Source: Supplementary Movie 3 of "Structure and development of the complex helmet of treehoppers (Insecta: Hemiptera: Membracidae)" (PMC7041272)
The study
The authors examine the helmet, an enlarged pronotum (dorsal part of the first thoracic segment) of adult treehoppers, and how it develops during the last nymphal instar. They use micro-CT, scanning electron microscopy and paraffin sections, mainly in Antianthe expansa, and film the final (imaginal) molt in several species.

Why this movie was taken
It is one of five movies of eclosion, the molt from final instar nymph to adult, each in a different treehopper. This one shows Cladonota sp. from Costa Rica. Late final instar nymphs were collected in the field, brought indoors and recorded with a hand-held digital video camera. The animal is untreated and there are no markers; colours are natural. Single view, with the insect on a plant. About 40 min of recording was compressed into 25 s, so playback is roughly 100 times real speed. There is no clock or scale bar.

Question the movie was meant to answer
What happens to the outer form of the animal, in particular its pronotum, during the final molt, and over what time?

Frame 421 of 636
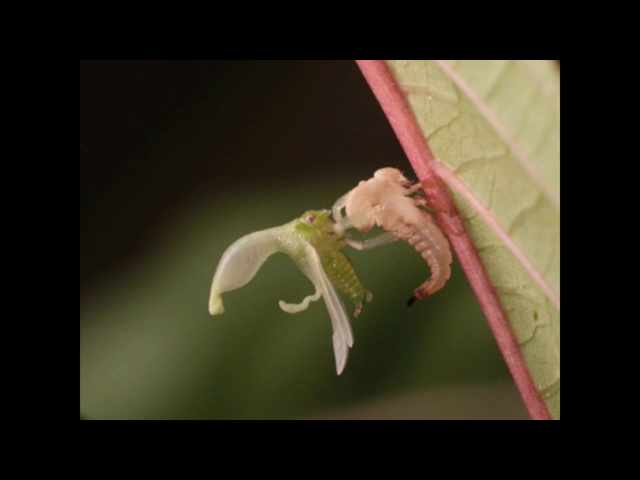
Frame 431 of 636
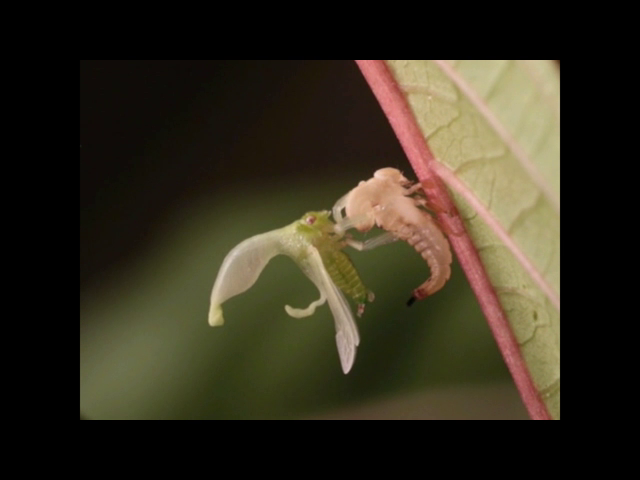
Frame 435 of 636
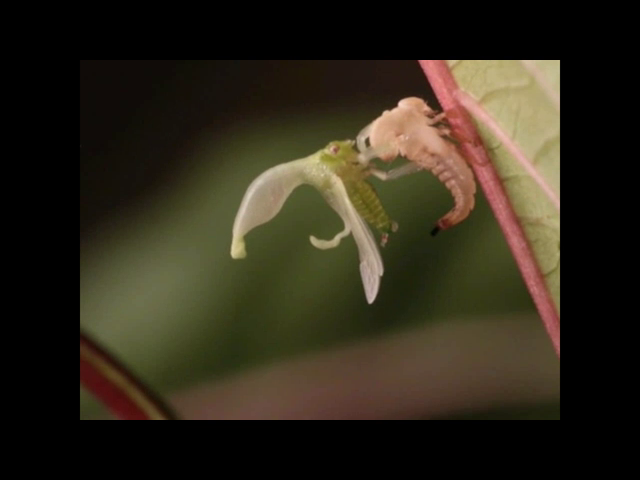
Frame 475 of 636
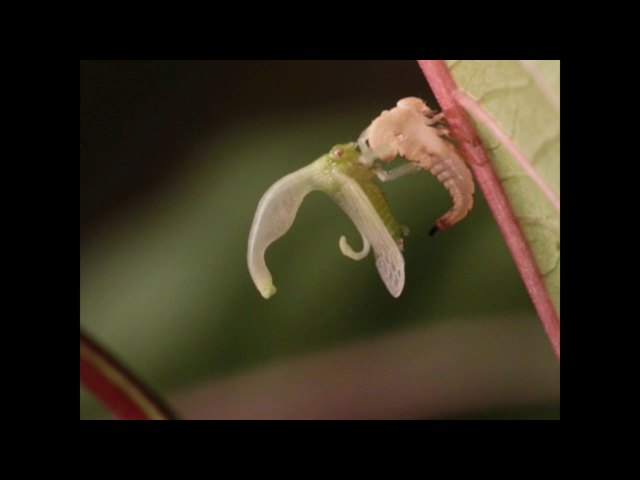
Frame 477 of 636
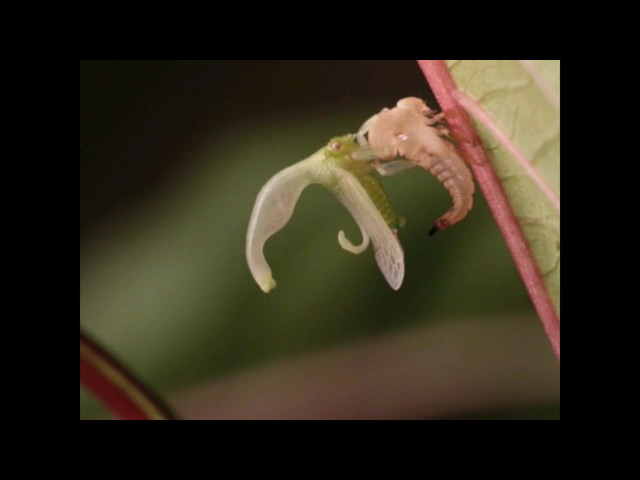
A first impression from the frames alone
The kinked stalk of the posterior process may act as a valve that delays inflation of its end. Seen: the process first forms a kinked S (363 to 435), then a smooth hook (453 to 526), then a sharp elbow with a stubby opaque end (544 to 562). The end swings from pointing toward the horn to pointing away within about 562 to 580, and only afterwards lengthens into a thinner, curved blade (598 to 635). Established: a sharply kinked soft tube resists flow until pressure or base expansion opens the kink. Inference: fold geometry could by itself time the inflation, with the end filling only once the elbow opens. The notes describe base-to-tip unfolding but not the kink as a gate.

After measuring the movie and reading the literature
Treehopper rear spine's bend opens as it inflates
In the one treehopper filmed, the end of its rear helmet spine begins to lengthen while a sharp bend in the spine is opening, which fits ordinary base-to-tip inflation at least as well as a bend acting as a valve, and the film alone cannot tell the two apart.

The movie cannot decide whether the bend acts as a valve: that needs dye, pressure or internal imaging, none of which could be run. What follows rests on one animal, one opening event and one view.

The rear process of the Cladonota helmet emerges as a soft folded rod and ends as a broad curved blade. The shape sequence is real. I segmented the process, followed its midline and used a small tooth on the outside of the elbow as landmark. From tooth to tip the end piece stays at 27 px through frame 547, rises by 553 and reaches 84 px. The elbow is near 81 degrees until about 541, opens from 543, passes 105 at 553 and settles near 146 at 577. About a quarter of the length gain occurs during opening, and the rate rises smoothly. The end widens rather than thins, and its swing lasts from about 533 to 579.

In favour of a valve, the end piece is constant while the elbow is sharp and starts to grow as it opens. Against the strict version, growth does not wait for opening to finish, and no step marks an angle. After the elbow has opened, the outermost part stays narrow for at least 20 more frames while tissue beside the tooth widens first, so filling still moves progressively towards the tip.

Two arguments that looked stronger did not survive checking. The S-kink's reverse bend is gone by 441 and is opposite in sign to the later elbow, and the end does not grow then. But the stalk upstream was still narrow, the base is hidden, and the hook soon tightened again, so fluid may simply not have arrived. The horn fills its knob last, but its end is also hooked earlier, so it is no control without a bend.

I favour expansion from base to tip under fluid pressure, at about 65%, with the elbow opening as expansion reaches it; a valve or partial resistance gets about 20%. A related adult keeps an angle here (Fig. 1d). Of four other species' movies, none showed a gated end by eye, and one, Bocydium, showed a gentle bend moving tipward; none was measured.

The source paper already proposes that pressure extends furrows that set rate and direction. Beetle horn work assigns angular change and elongation to different folds, and fly wings combine unfolding with stretch. What remains new is the time course of one process.

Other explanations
1. Elbow as valve, or partial resistance, timing the end piece (about 0.2). For: flat 27 px baseline below about 95 deg, rise at about 105 deg, faster growth as it opens. Against: the strict form (fills only once open) fails, since 27% of length gain precedes the plateau; no step; tip-most part stays narrow at least 20 frames after the plateau. Needs dye or pressure test: not run.
2. Stiffness gradient, or a late rise in body pressure, setting both opening and growth (about 0.12; overlaps the favoured view). For: near-simultaneous onset. Against: no measurement; pressure and stiffness are unseen.
3. Rotation out of plane or release from the wing producing a false angle or length change (about 0.03). For: single view, hidden base. Against: area grows 5.8x and width nearly doubles.
4. Splice or zoom artefact (<0.01). No large jump at 537-635.

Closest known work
Nearest, PMC7041272 (opened, in part): the same movie and the general pressure-driven unfolding; no elbow kinetics.
PMC7806817 (opened, passages): beetle horn; folds in the base give an angular change and stalk folds give elongation, under internal pressure. Different insect, simulation, no valve in passages read.
PMC11634967 (opened, passages): Drosophila wing deployment; 3-fold length gain within 2 min by fold opening plus about 1.6x expansion. Different organ, no kink valve in passages read.
PMC10113369 (opened, passages): hydraulic wing expansion in cicadas.
PMC5655322 and PMC10204744 (search abstracts only): beetle horn furrows; engineered inflatable origami with sequential unfolding.
Seven searches showed no kink-gated helmet inflation; closed literature not covered. Left as new: only the measured angle and length time course of one Cladonota process.

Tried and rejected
Automatic elbow by maximum curvature was noisy and jumped to the base after 579; replaced by the tooth landmark. Yellowness as a marker of unexpanded cuticle failed because body colour and exposure dominated. Total lengths at 347-431 are not compared because the wing cuts the skeleton at different points. Persistence of the S-kink's reverse bend as the late elbow was tested and rejected. Withdrawn after recheck: using the horn as a kink-free control, and using the roughly 100-frame delay after 441 as strong evidence against a valve.

